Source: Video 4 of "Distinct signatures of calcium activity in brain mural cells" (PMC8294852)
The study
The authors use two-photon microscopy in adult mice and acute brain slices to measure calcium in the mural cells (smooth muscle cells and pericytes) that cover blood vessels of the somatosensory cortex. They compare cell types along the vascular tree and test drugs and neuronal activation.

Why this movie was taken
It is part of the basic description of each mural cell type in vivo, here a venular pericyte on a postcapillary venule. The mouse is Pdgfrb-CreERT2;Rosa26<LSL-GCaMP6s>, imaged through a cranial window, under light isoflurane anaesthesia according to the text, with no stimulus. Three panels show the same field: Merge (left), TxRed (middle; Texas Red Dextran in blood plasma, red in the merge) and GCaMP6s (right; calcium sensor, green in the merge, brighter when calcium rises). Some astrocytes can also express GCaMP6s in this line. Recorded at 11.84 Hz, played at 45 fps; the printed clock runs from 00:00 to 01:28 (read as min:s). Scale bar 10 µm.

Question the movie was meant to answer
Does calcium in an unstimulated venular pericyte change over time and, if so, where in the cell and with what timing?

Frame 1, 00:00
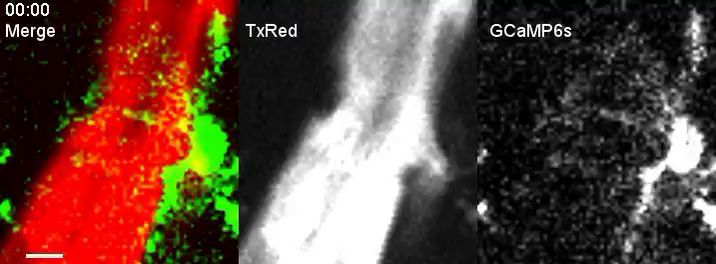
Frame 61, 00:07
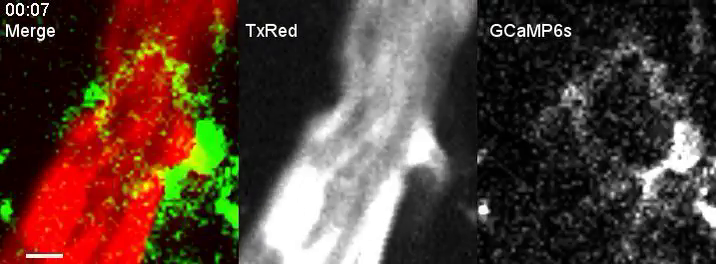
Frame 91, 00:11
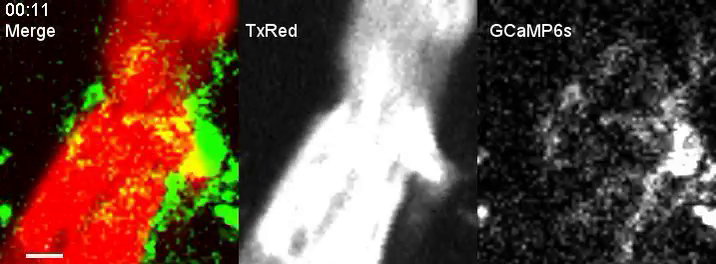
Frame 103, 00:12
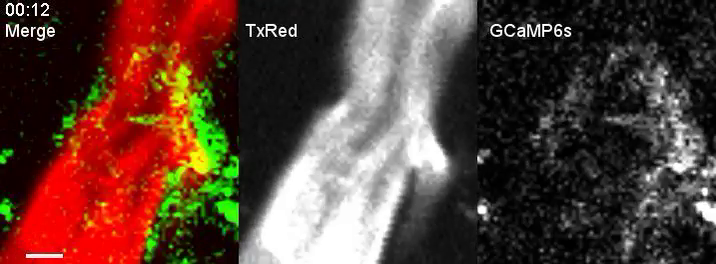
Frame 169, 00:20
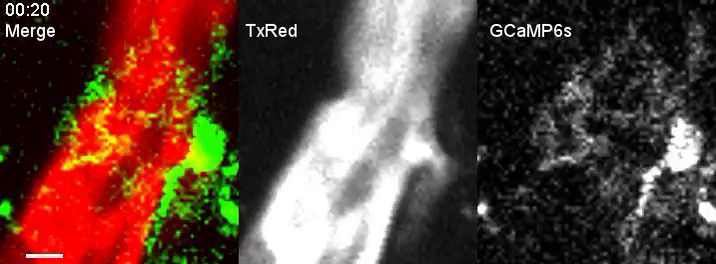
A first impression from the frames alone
One unstimulated venular pericyte runs several calcium clocks: a soma that rises about every 4 s and branches that fire separately. Seen: the soma rises roughly 19 times by the clock, usually with its downward process, and can be near saturation with the distant mesh quiet (28, 55, 1:05) or low with the mesh lit (32, 47). Inferred: thin branches hold their own sources, and narrow connections probably limit exchange with the soma. This answers the experiment's question for this cell. Known: capillary pericytes also show microdomain transients, so the new part is mainly the cell type and the fast irregular soma cycling.

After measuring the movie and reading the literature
Venule pericyte parts flicker with calcium separately
In one unstimulated pericyte on a small brain vein, the cell body brightened with calcium at irregular moments about every 4 to 6 seconds while 7 of 8 measured patches of its surrounding mesh showed no detectable link to it, a pattern that the source paper already states and plots.

First, what is missing or went against the finding. No membrane label or drug exists in this movie, so one-cell identity and mechanism cannot be tested. At event level only 12 of 20 soma peaks have a downward-process peak within 1 s (chance 8.5, p = 0.063), so 'usually with its process' is not established. One mesh patch, left lower, is weakly tied to the soma (r = 0.26, surviving correction). There is no clock: intervals vary by about 30% and the spectral bump does not beat correlated noise (p = 0.15).

What is seen, in one cell over 88 s: the soma brightens 13 to 22 times depending on threshold, 4 to 6 s apart, so the reader's 19 is fair. Soma and near downward process share a continuous signal (r = 0.47), while 7 of 8 mesh regions show no detectable correlation with the soma (-0.13 to 0.15), before and after removing the red signal. Noise does not explain this, since halves of one region agree at 0.66 to 0.96, and clipping does not, since the mesh is almost unsaturated. Correlation falls from 0.52 at 2-4 um to 0.05 at 18-25 um, and seed maps show local patches. Of the five moments named, 32, 47 and 65 s hold; 28 and 55 s hold partly.

The one capillary pericyte movie behaves likewise. Two movies with ensheathing cells stay correlated over distance, but sideways shifts of 1 to 2.6 px make them a poor negative control. No second venular pericyte movie exists here.

The best explanation is local calcium transients within a pericyte. Local sources in branches and narrow necks that limit exchange are inference. Part of the mesh may belong to another pericyte or to a labelled astrocyte.

The paper already reports this. It states that capillary and venular pericytes show asynchronous signals in microdomains along processes, citing this movie; Figure 2D plots unmatched soma and process traces; Figure 3 supplement 3 quantifies venular soma and process signals in 9 in vivo and 11 slice cells. So the reader's proposed novelty, cell type plus irregular fast soma activity, is in print. Elsewhere, capillary pericyte transients depend on stores and Orai channels (PMC10164186), and ureteric venular pericytes oscillate under vasopressin (PMC4655834). What remains is a spatial decay length from one contrast-adjusted movie: a refinement of low interest.

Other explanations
1) Two or more cells: a neighbouring pericyte or a labelled astrocyte owns part of the mesh. For: GCaMP-positive astrocytes in this line. Against: mesh looks continuous with the soma region and stellate mesh is the paper's venular pericyte shape. The deciding test, a membrane or structural label, cannot be run. 0.3 for part of the mesh. 2) Noise or clipping creates independence. Against: split-half r 0.66-0.96, mesh 0-1% saturated, same result with rarely saturated soma pixels. 0.03. 3) Motion, focus or dark plasma. Against: small drift, soma-mesh values unchanged after red regression. For: left upper versus red r = 0.19-0.43. Axial motion cannot be checked. 0.06. 4) A delayed wave from the soma. Lags to 4 s give no soma-led mesh link above the shift null; the one exception, left lower, leads the soma by 2.7 s (0.34) and is also linked at zero lag. 0.05. 5) A regular 4 s oscillator. Against: p = 0.15, CV about 0.3. 0.1.

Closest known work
Nearest: PMC8294852 (source, opened): same cell type and movie, same conclusion; lacks a correlation-with-distance measure. PMC10164186 (opened, passages): spatially incoherent soma and process transients in mid-capillary pericytes in slices, with Orai, RyR and IP3R roles; other cell type, has mechanism. PMC4655834 (opened, passages): vasopressin-evoked calcium oscillations in pericytes of ureteric venules; agonist-evoked, other organ, not about branches. PMC12491807 (opened, passages): soma and process transients in brain pericytes in vivo with nimodipine; my word search returned no venule passage. Hill et al. 2015, cited by the source for capillary microdomains, was not available. Left as new: only a spatial decay length and a region count in one cell.

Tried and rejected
Regular soma rhythm (AR(2) global p = 0.15). Soma-led wave. Soma and downward process as matched events (12 of 20, p = 0.063); only the continuous correlation stands. Complete soma-mesh independence (left lower linked). Ensheathing movies as clean negative control (sideways field shifts). Range-scaled peak counts discarded because static spots gave 18-35 'peaks'; absolute prominence is better but one static spot still gives 15 at prominence 20. Clustering failed on a library argument, rerun in a check.

